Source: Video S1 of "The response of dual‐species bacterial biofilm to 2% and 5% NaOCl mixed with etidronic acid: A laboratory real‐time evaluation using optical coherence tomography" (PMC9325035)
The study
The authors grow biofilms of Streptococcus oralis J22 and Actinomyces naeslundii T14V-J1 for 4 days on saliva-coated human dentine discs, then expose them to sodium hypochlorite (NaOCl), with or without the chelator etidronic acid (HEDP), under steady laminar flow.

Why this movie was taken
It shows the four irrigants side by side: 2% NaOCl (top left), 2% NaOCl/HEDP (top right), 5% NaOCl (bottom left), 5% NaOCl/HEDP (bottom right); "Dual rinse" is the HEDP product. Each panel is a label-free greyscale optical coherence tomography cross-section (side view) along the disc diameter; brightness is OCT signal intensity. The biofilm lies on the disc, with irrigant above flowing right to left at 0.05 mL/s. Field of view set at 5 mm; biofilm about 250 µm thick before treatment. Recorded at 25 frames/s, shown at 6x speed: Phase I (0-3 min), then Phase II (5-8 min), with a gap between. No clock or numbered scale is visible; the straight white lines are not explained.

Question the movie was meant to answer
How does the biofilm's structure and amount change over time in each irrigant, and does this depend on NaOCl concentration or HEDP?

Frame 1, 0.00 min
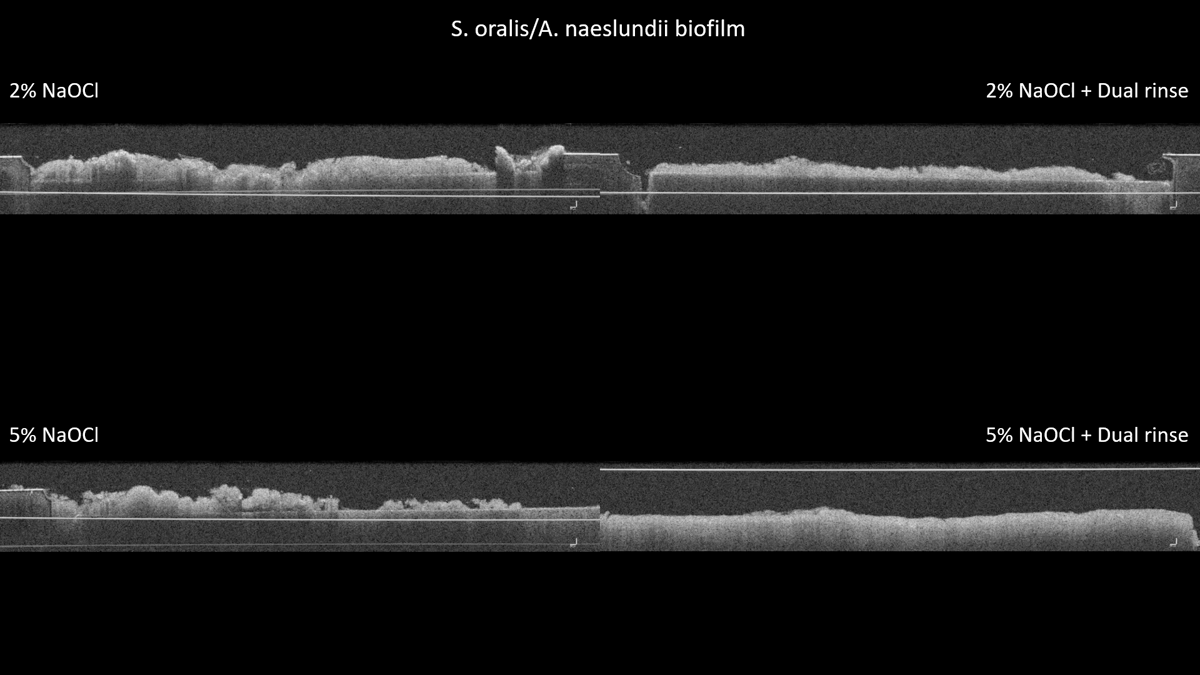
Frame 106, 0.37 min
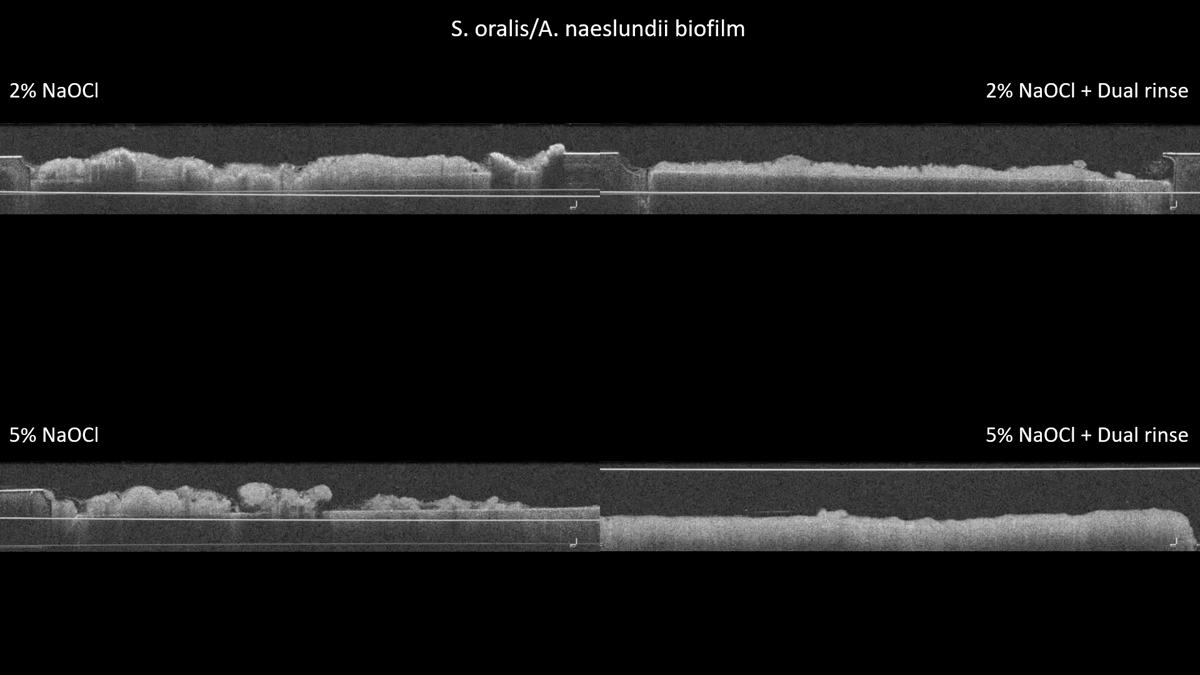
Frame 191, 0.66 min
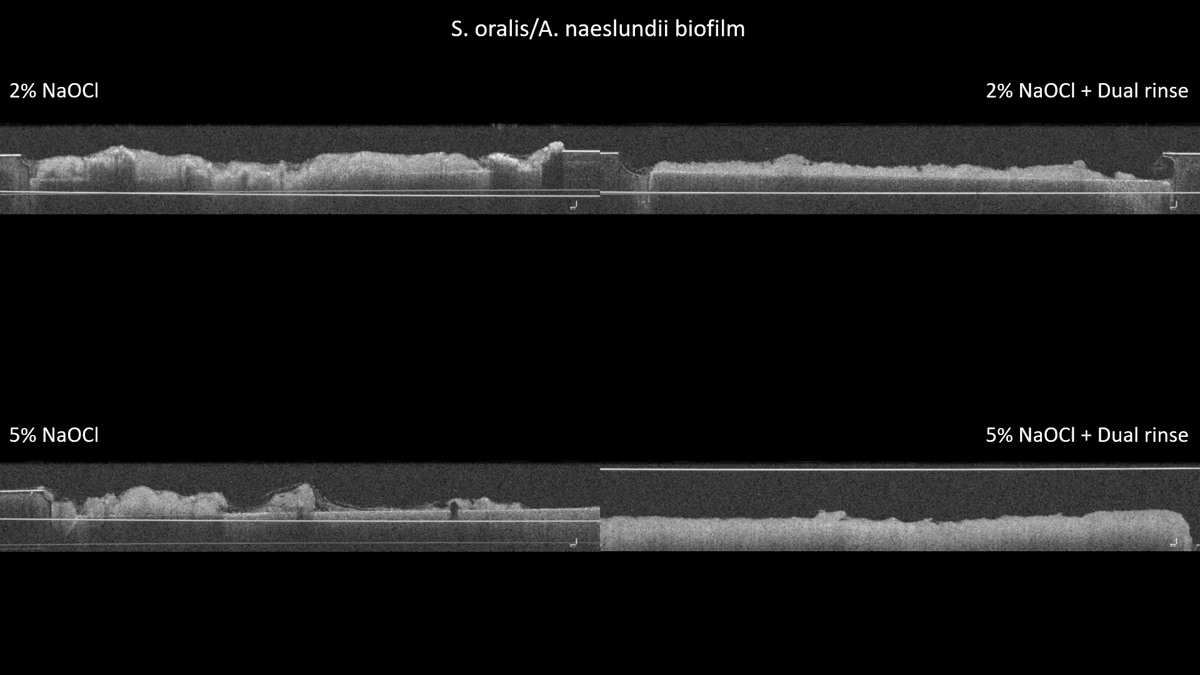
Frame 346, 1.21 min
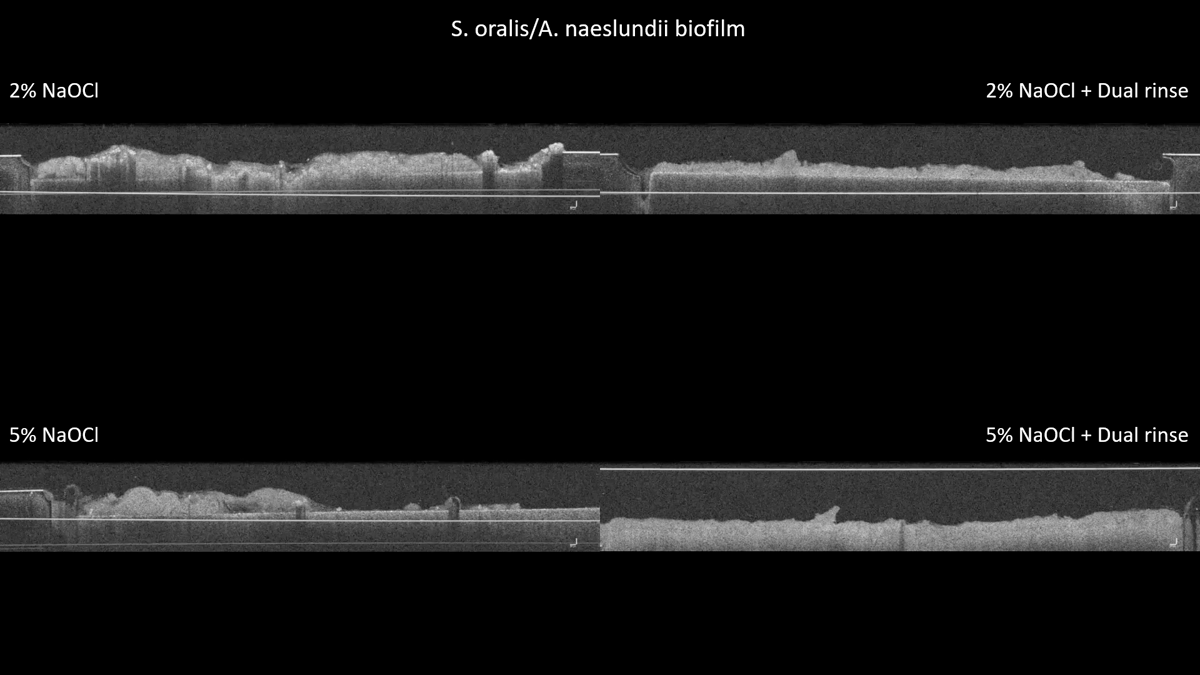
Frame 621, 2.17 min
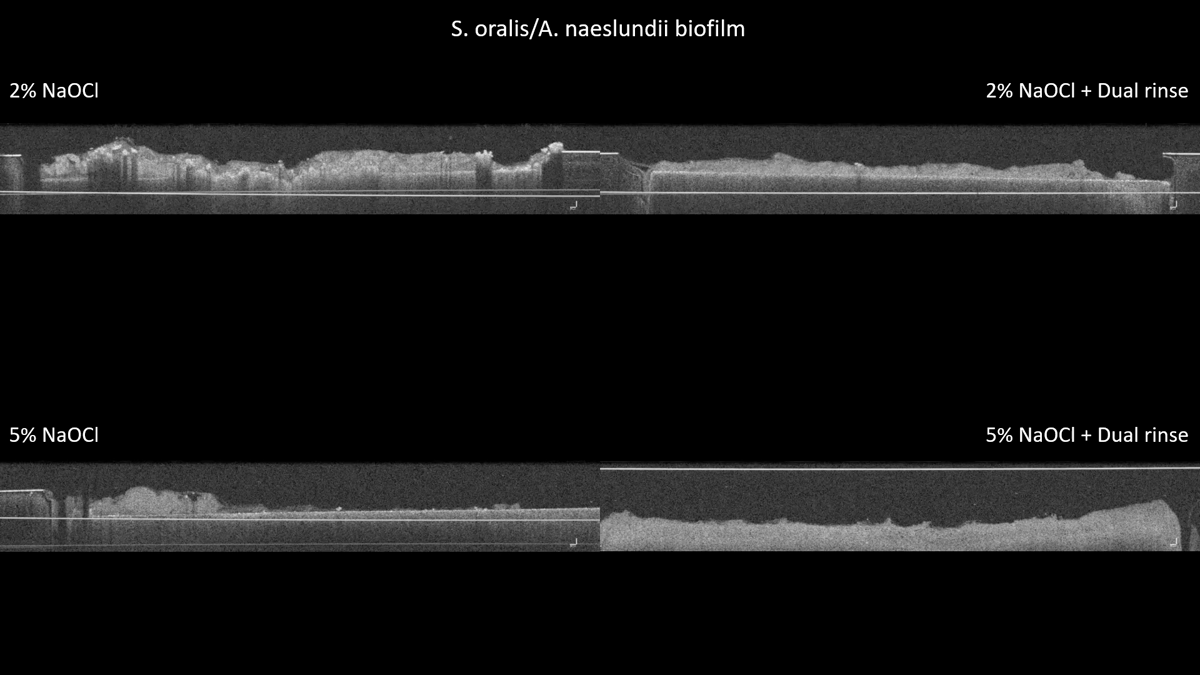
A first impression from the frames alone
The layer fades to a translucent 'ghost' at nearly constant height. Seen: the layer keeps its outline but loses much of its scattering, and the dentine line beneath stands out more clearly; the irrigant does not dim in parallel. Known: OCT signal comes from refractive-index contrast of cells and matrix. Inference: lysis or loss of cell contents may leave a hydrated matrix shell, so thickness would overstate the surviving biomass. The alternative is optical clearing, where irrigant solutes soak in and match the refractive index with little chemical damage. These give opposite readings of how well the irrigant worked.

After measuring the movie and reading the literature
Treated biofilm dims but stays in place
In one bleach-plus-chelator panel, all 33 measured stretches of dental biofilm lost brightness while mean thickness changed little; the other three bleach panels dim too, and the paper already counts such dimmer material as 'disrupted' biofilm.

What cannot be settled comes first. No test here can tell chemical loss from optical clearing: there is no rinse-back, no matched non-oxidising control, no assay and no raw signal scale. The movie shows one disc per irrigant.

What is seen is firm. In the 2% NaOCl/HEDP panel all 33 of 33 stretches of the layer dim, by 41-70 grey levels, from a mean of 163 to 107 over a noise floor near 55. The dentine beneath brightens in 33 of 33. Irrigant and holder ledges stay level, so a general drift in gain is not the cause. Mean thickness rises 18% and ends 8% up, yet single stretches end between 0.65 and 1.47 of their start. The constant height is an average.

The loss moves inward in most places: the base lags the top in 27 of 33 stretches, leads in 5 and ties in 1. It is quick in Phase I and slow in Phase II, when dentine brightens further in only 4 of 33. About a third of the loss falls in the unfilmed gap.

The other irrigants dim too: 40 of 43 stretches in 2% NaOCl, 51 of 51 in 5% NaOCl/HEDP, and 7 of 7 in the 5% NaOCl remnant. Two stretches in 2% NaOCl brighten. The 5% NaOCl remnant ends brighter than the 2%/HEDP layer, so the final level does not follow concentration.

I infer loss of scattering material by oxidation, with a residue left in place. Sister studies support this, since the low-grey layer was still found after neutralisation and return to buffer, but they used no HEDP. Deliberate clearing takes seconds in stronger media. Against me, a subpixel test of the dentine position pointed towards clearing, though it is too biased to trust, and one earlier study found 2% NaOCl barely affected this biofilm in 60 s.

The source paper already contains the result. 'Disrupted' means lower grey; its share rises from 27 to 68% while total biofilm stays above 100%, with near-zero loss rate. Its closing text was read and adds nothing on light scattering. What remains is small: the depth lag, the brightening dentine, and a caution that bright pixels late in this panel are nearly all dentine in my own segmentation. Whether the authors masked dentine is unknown.

Overall: a real observation, ordinary for this method, with its cause untested.

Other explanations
1. Passive optical clearing by solutes (9% w/v HEDP powder plus NaOCl), about 15% as main cause; a part share stays open. FOR: also top-first, also unmasks dentine; the dentine line under the thick layer moved down about 0.4 px while ledges moved up 0.2-0.4 px after 70 s, the direction clearing predicts and not the one expected from loss of dry mass, although peak bias and the bump make this test unreliable. AGAINST: dimming lasts over 180 s in a layer about 0.1 mm thick (inferred scale); 2% NaOCl without HEDP dims to a similar level (119 panel mean); published clearing takes seconds in media of index 1.39-1.44; low-grey layer is found after neutralisation in buffer in sister studies.
2. Swelling and loosening by bubbles and flow without chemical loss, the paper's account, about 15%. FOR: early swelling; the low-grey layer was mechanically weak in earlier work. AGAINST: mean thickness is up only 8-18% while signal above noise halves on the display scale; stretches that end thinner dim as well (33 of 33).
3. Gain, scaling or focus drift, under 5%. AGAINST: irrigant within 2.9 levels in every stretch, ledges steady, dentine brighter. Focus was not measured directly. Auto-scaling is a known hazard.
4. A changed section or disturbance at the splice: may add to the step between 180 and 300 s, cannot explain the smooth Phase I fall.

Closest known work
Nearest: PMC9325035 (source, opened), same movie and same change, counted as disruption with stable total biofilm. Left as new: only the depth lag (27 of 33 stretches, one disc) and the dentine brightening.
PMC7328852 (opened): same species, 2% NaOCl; low-grey layer defined as 'disrupted' because it detaches easily; grows with time after neutralisation. Differs: static endpoint, no HEDP.
PMC7328853 (opened): same species, buffer control and 2, 5, 10% NaOCl, scanned in buffer afterwards. Differs: 60 s endpoint, no HEDP.
PMC6611762 (opened): OCT intensity tracks bacterial density after rescaling. Differs: no oxidant.
PMC9870912 (opened): index matching clears biofilm in seconds. Differs: contrast media, confocal.
PMC7839520 (opened, passages): salt solution RISA and NaOCl on this biofilm; no grey-level test of clearing in passages read.

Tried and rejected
Optical-path test on the dentine line: direction favoured clearing, but the peak is biased by the fading layer and an edge bump, so it decides nothing.
dB calibration from speckle: not attempted further, as display noise is resampled and compressed.
First 5%-panel windows were wrong and the 5% NaOCl rows of a check touched the window edge; both replaced by a check.
My earlier statements that thickness hardly changes, that dimming is the same everywhere and that 5% ends lowest were narrowed by a check.
Duplicate frames: none.

